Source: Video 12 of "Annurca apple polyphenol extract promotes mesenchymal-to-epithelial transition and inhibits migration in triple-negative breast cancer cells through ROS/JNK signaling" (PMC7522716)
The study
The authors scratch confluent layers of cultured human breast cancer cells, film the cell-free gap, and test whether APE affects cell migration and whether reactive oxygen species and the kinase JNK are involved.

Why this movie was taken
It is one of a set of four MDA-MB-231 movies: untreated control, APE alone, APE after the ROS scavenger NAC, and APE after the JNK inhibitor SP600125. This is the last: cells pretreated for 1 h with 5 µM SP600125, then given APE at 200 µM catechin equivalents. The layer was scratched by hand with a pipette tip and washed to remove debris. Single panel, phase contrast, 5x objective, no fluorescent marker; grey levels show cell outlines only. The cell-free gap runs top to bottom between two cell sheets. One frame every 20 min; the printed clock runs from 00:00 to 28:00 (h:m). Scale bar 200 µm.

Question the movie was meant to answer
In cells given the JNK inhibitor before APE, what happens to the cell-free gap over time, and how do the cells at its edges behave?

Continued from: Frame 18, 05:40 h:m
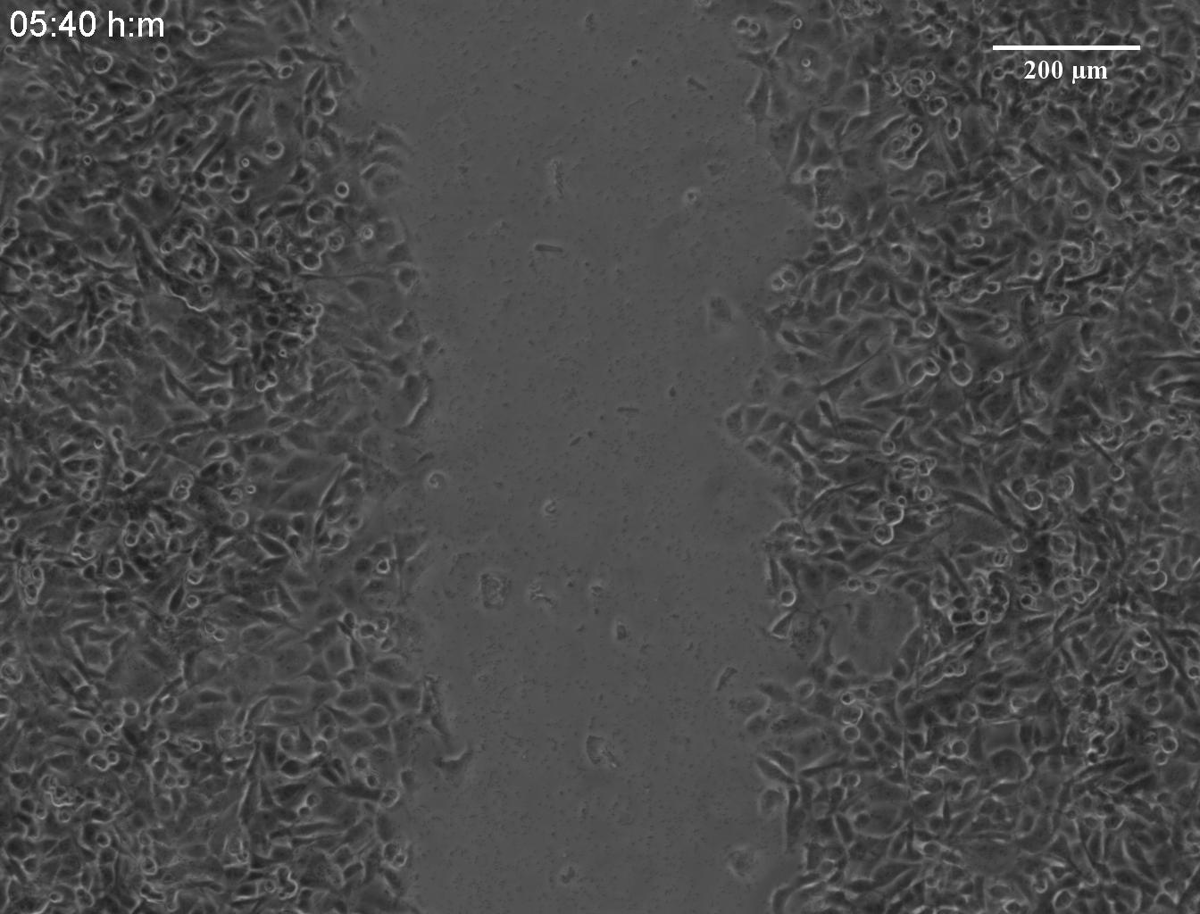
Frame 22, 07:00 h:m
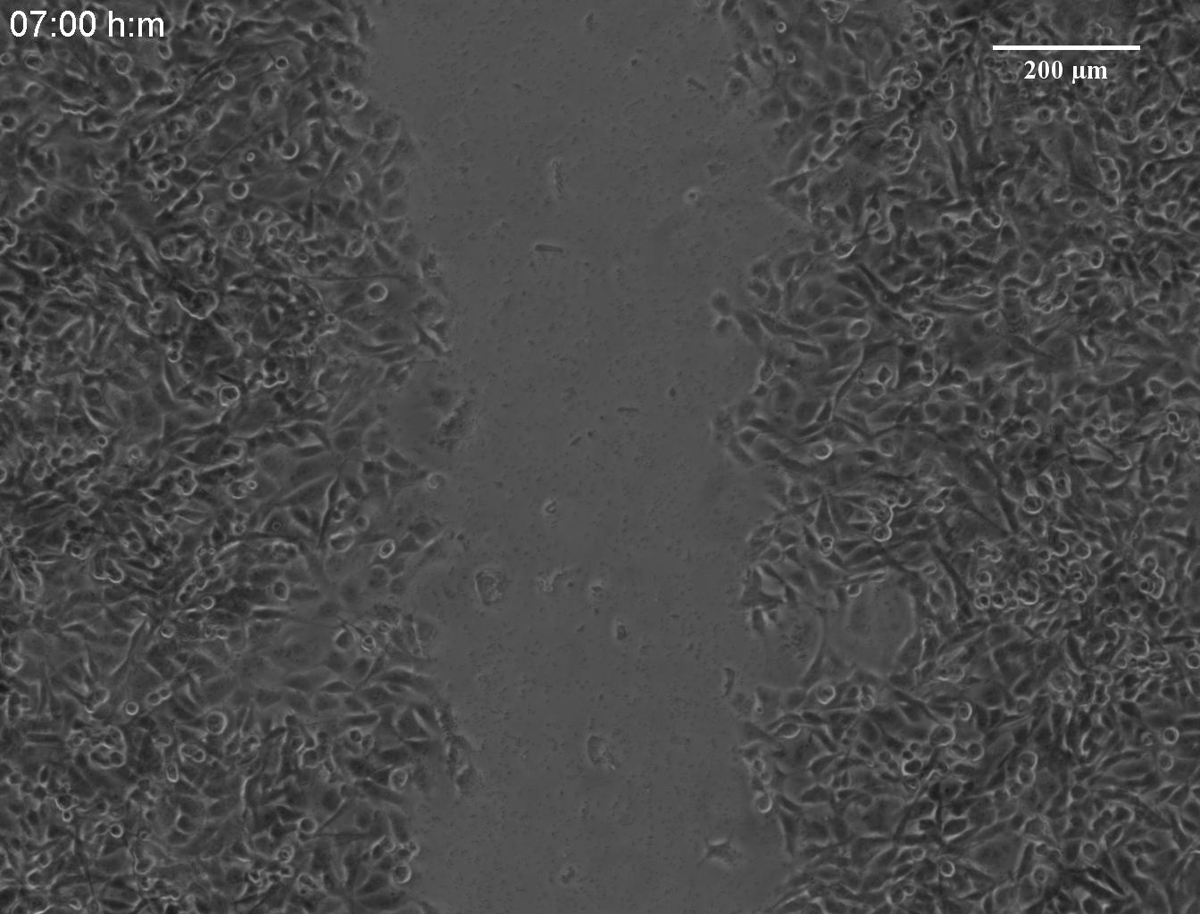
Both sheets keep closing the gap, by roughly 35 µm over 80 minutes for a typical stretch and up to about 80 µm lower down, leaving about 400–450 µm at mid-height. Followers are catching up with leaders: the two leading cells low on one sheet hardly gain ground, while cells behind reach them and fill in the front. Higher on that edge, a broad, thin cell with a granular centre pushes into the gap, suggesting strong lamellipodial spreading.

An isolated flat cell ahead of the opposite sheet rounds up by 06:00, becomes a pair by 06:20, then flattens and meets the advancing front. This is probably a survivor dividing and respreading, so division is still possible under SP600125 plus APE and adds slightly to coverage. Round edge cells near the smooth patch also multiply, then spread.

Near the bottom, another isolated cell turns star-shaped, consistent with re-adhesion. The slender cell suspected of breaking away stays almost still, which weakens that reading.

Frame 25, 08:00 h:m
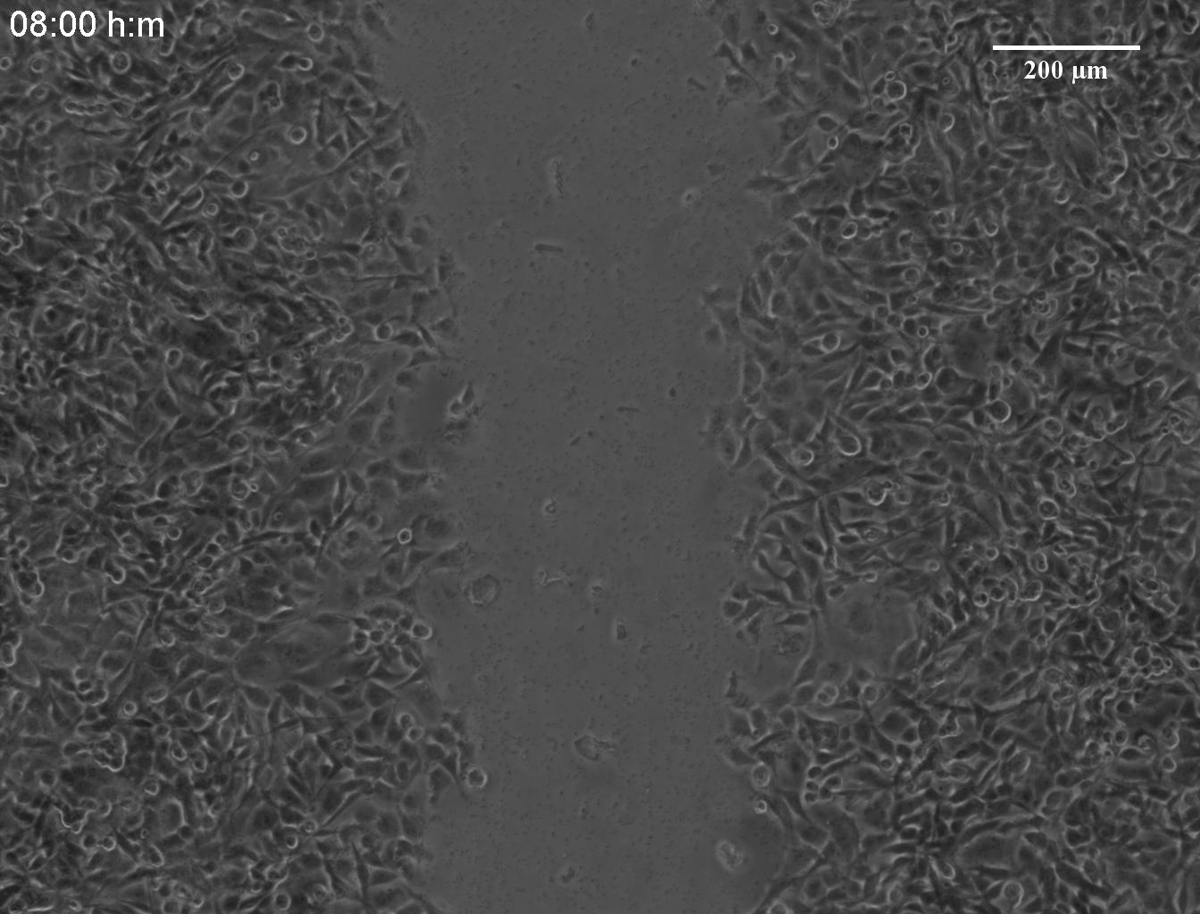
Both sheets keep advancing by traction at local points, most edges gaining about 5–25 µm in the hour. The front near the slender cell ahead of one sheet has filled in behind it, so that cell is being reabsorbed, which further weakens the idea of a single-cell breakaway.

Edge cells are also rounding up, which pauses their crawling. On the broad, thin spread at the opposite edge, a round cell appears by 07:20, a pair by 07:40 and a compact, elongated body by 08:00. Division is the likely reading, and the granular centre noted earlier may therefore have been a separate cell. The star-shaped isolated cell rounds by 07:20 and looks two-lobed by 08:00, probably dividing, though retraction is possible. A leading cell low on the same edge as the thin spread rounds only by 08:00.

The very large cell forming the smooth patch now has a neighbour of similar breadth on its gapward side, with granules over its centre. In HeLa cells, SP600125 at 20 µM for 48 h causes mitotic arrest and polyploid giant cells (PMC5123282), but the first of these cells predates filming, and cells of this kind also lie in the untreated control at its start, so the drugs need not have made them.

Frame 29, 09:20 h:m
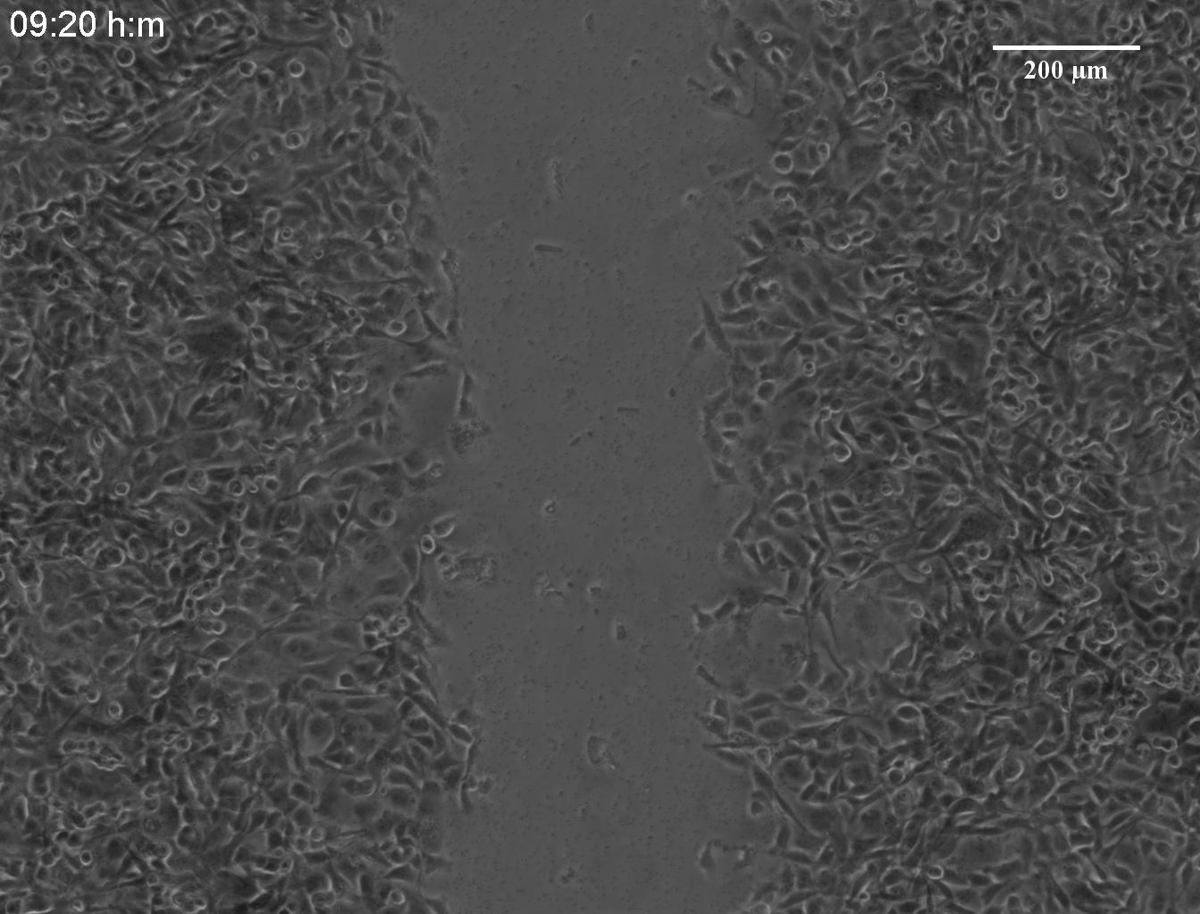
Both sheets keep invading, and the sheet beside the smooth patch now leads. Several of its edge cells gain about 25–45 µm in 80 minutes, while much of the opposite margin gains 0–20 µm. Narrow, spindle-shaped cells reach into the gap along that faster edge, and near its upper end thin margins spread onto bare substrate. This fits continued lamellipodial traction under SP600125 plus APE.

The two-lobed isolated cell near the bottom spreads into two angular bodies, which strengthens the division reading and suggests the daughters are re-adhering. On the opposite edge, the rounded low leader gives way to a slender cell with small bright fragments beside it; respreading is likely, division unproven. A bright pair newly rounded at mid-edge may be dividing or detaching.

The very large cell of the smooth patch persists with its dark centre, probably the nucleus. Its gapward neighbour broadens toward the front as spindle cells crawl along the curved border between the two, so the front here partly consists of one or two giant cells spreading rather than many small ones advancing.

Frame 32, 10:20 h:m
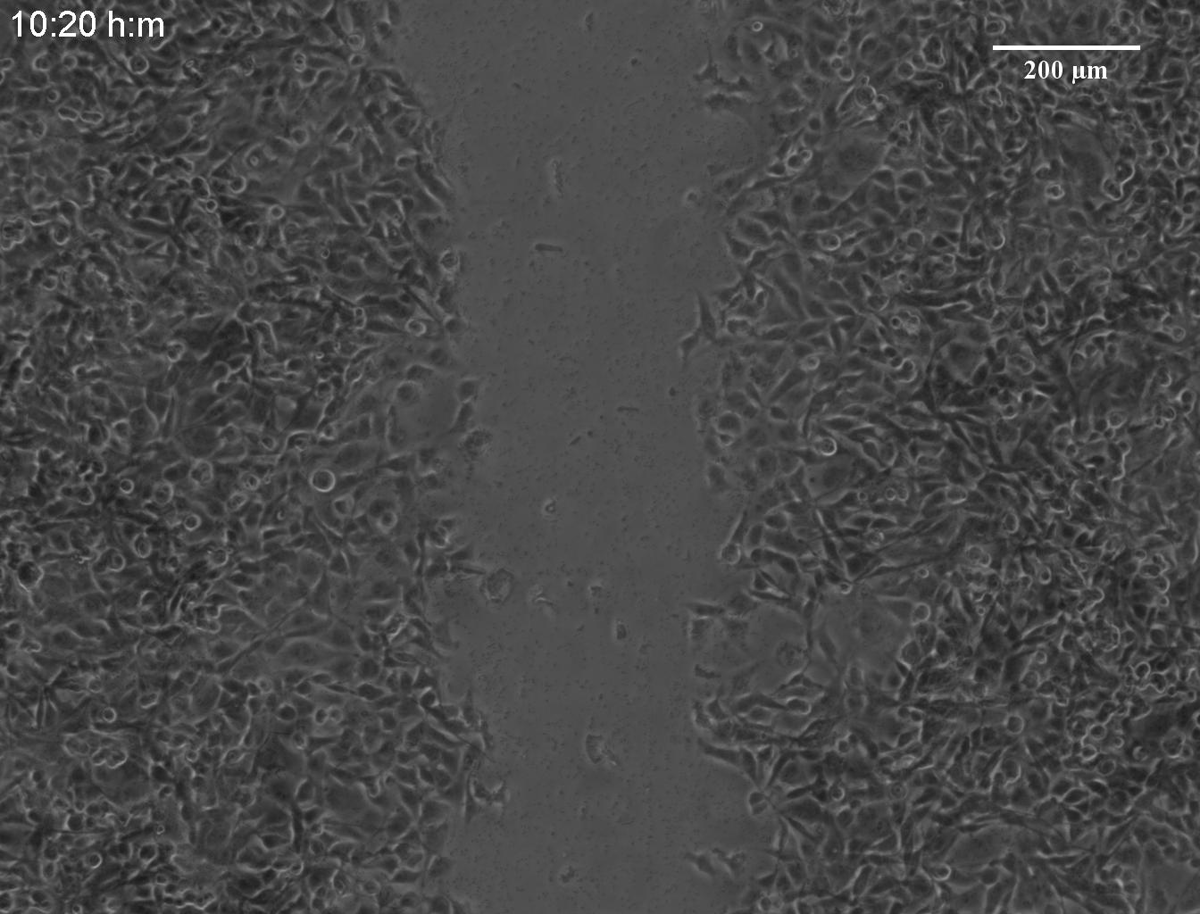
Both sheets keep invading slowly, most edges gaining about 0–25 µm in the hour, so the sheet beside the smooth patch no longer clearly leads. The gap is now about 300–380 µm wide around mid-height. A spindle cell on that sheet's upper margin puts out several processes, as if sampling the substrate before committing to a direction.

The bright pair at the opposite mid-edge stays round until 09:40, then gives way to narrow cells pointing into the gap. This argues against detachment and suggests respreading, possibly after division. The granular remnant nearby compacts and shifts about 40 µm while neighbouring debris stays put; an advancing cell may be pushing it, or it may be loosely held.

Below the smooth patch, a round cell becomes a pair by 10:00 and flattens by 10:20, a convincing division under SP600125 plus APE. In the opposite sheet, an unusually large cell rounds by 10:00; mitosis, perhaps polyploid, is possible but unproven.

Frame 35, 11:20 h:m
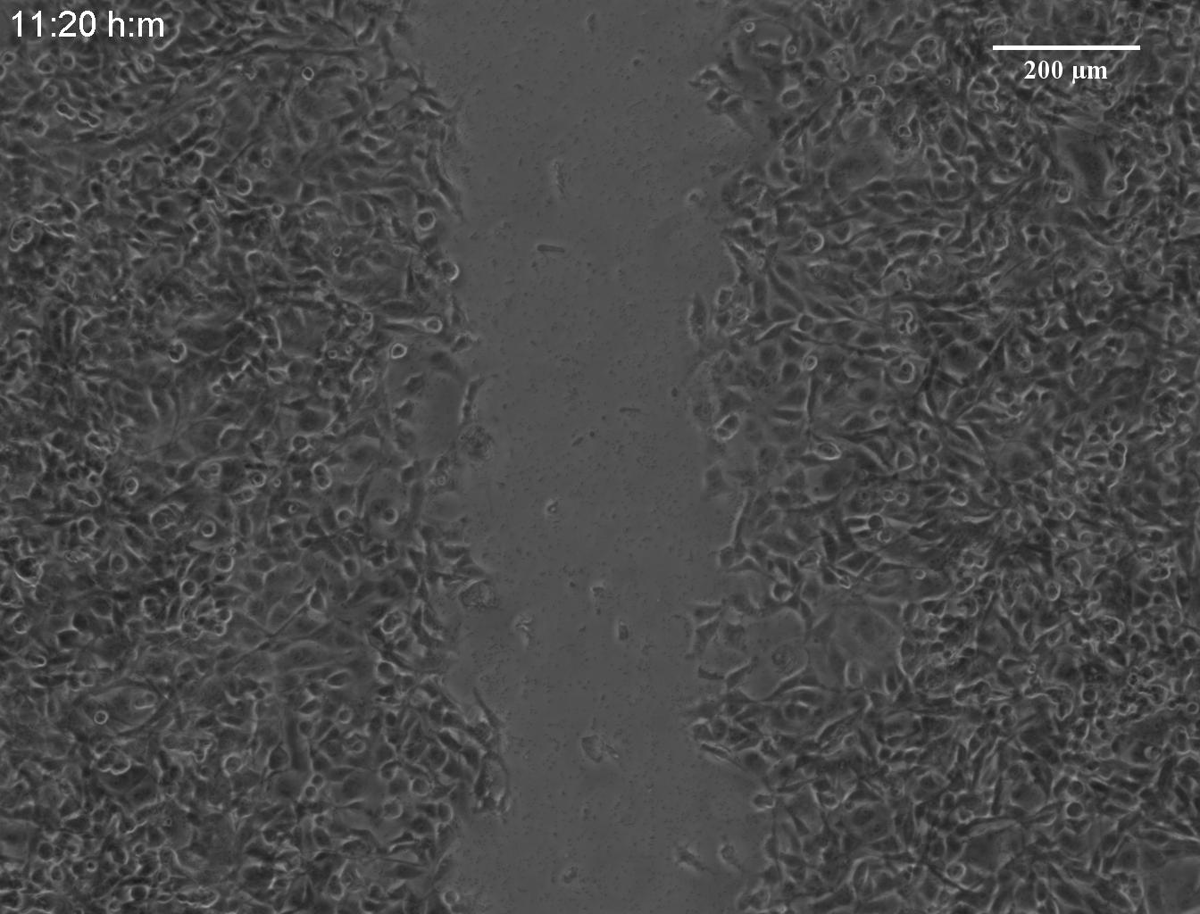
Both sheets keep invading slowly under SP600125 plus APE, most edges gaining 0–20 µm in the hour, so mid-gap is about 300 µm wide. Protrusion often fails to become net travel. The cell that put out several processes at the upper margin retracts them and becomes a compact oval beside the edge, so it has not committed to a direction. Low on the opposite front, a narrow spindle cell does gain about 20 µm.

The probable daughters near the bottom move apart, one shifting further into bare substrate, which supports division followed by independent crawling. The granular remnant moves about 30 µm back to the edge, which weakens the idea that advancing cells were pushing it; it is probably loosely held or being pulled in. The large rounded cell loses its bright outline by 10:40, but no daughters can be identified.

Rounded cells crowd the deep border of the smooth patch by 10:40 and then rearrange without entering it, which again favours very large, flat cells there.

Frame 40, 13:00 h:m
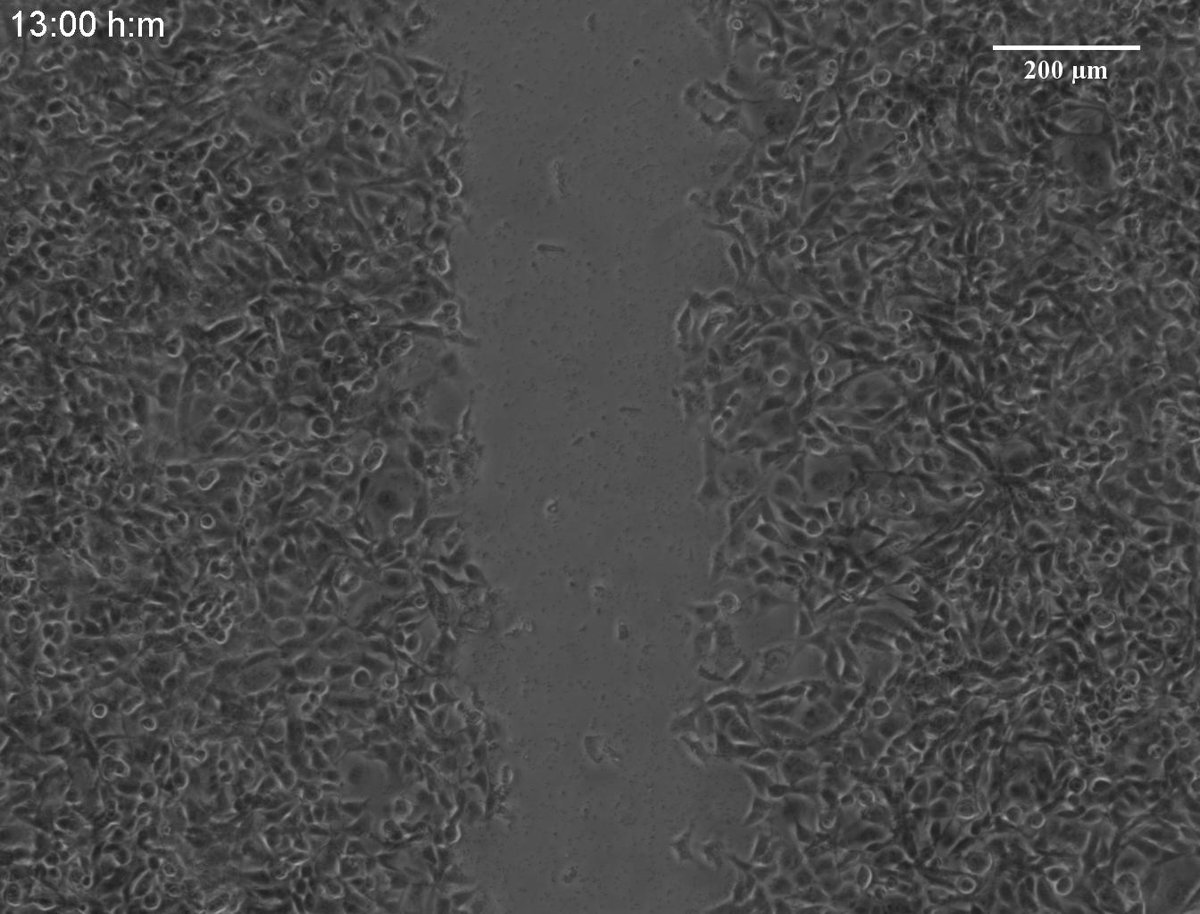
Migration under SP600125 plus APE is slow and now mostly one-sided. The sheet with the smooth patch gains roughly 10–35 µm at several points in 100 minutes, while much of the opposite margin gains under 10 µm. Followers consolidate earlier leads: several elongated cells join the once isolated slender cell in one ragged front, and near the bottom the margin closes on the two probable daughters, which barely advance themselves. The compact oval cell is also back among edge cells.

Deeper in, spindle cells converge into a star-like focus that tightens from about 12:20, probably aligned by shared traction on a contracting cell or cluster. Cell-generated force can thus be spent rearranging the layer as well as closing the gap.

The deeper part of the smooth patch shrinks as spindle cells now cross it, so my claim that cells do not enter it no longer holds there; the large cell may be retracting or being overlapped. Other broad cells with dark centres, perhaps nuclei, still support very large, flat cells in both sheets.

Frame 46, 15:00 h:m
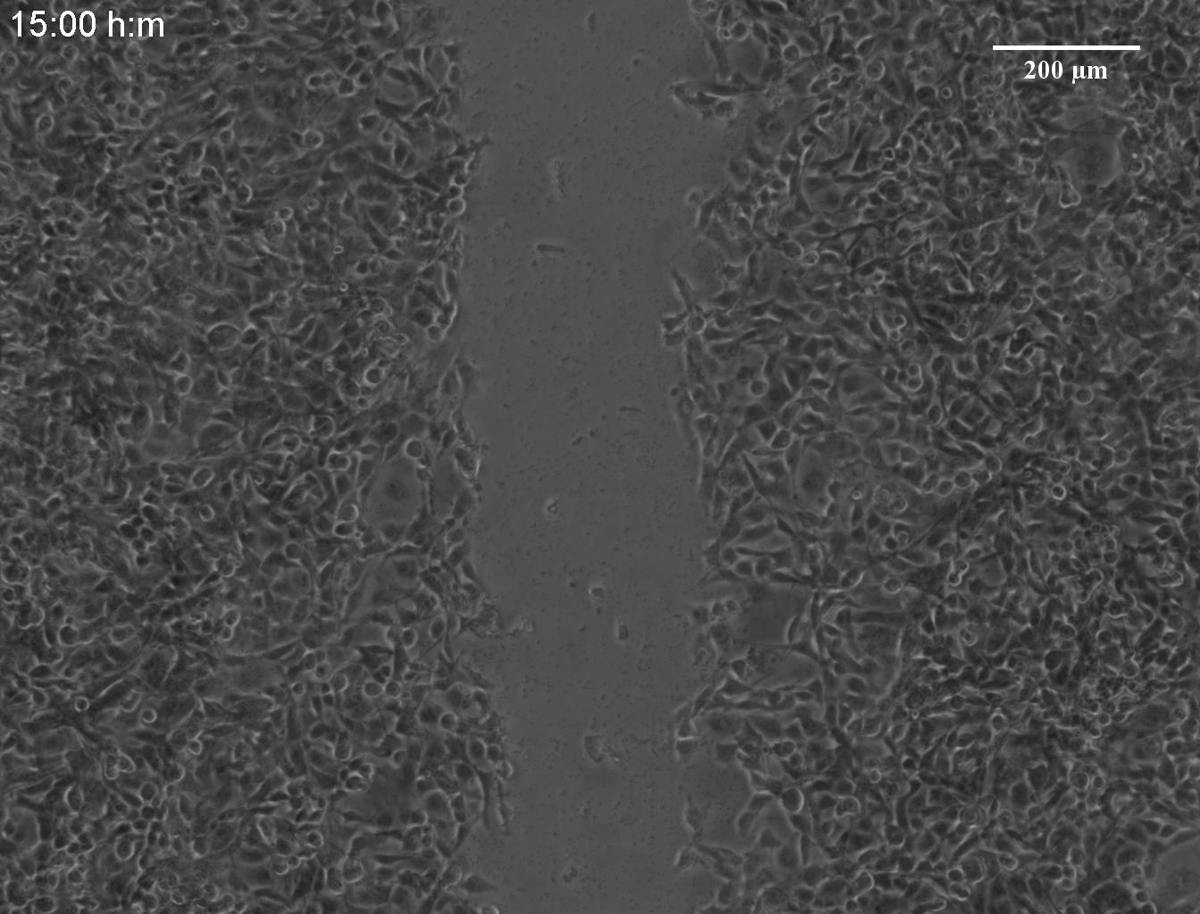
Both fronts are now close to stalling under SP600125 plus APE: cells mostly fill hollows rather than carry the leading points forward, and mid-gap stays about 300 µm wide. On the sheet with the smooth patch, elongated cells enter the notch above mid-height and gain up to about 60 µm, but the leading points gain only 0–20 µm. Near the bottom, a broad, thin cell appears to fill the hollow behind the two probable daughters, joining them to the front and probably ending their independent crawling. The opposite sheet gains about 40 µm at two places, so "one-sided" no longer describes the movement well.

The star-like focus loosens from 13:20 and is largely gone by 14:00, while a large cell with a dark centre stays beside it. Its pull was therefore transient, arguing against stable clumping. Spindle cells now line the smaller smooth patch. Slowing could reflect treatment or relieved crowding; the companion movies must decide.

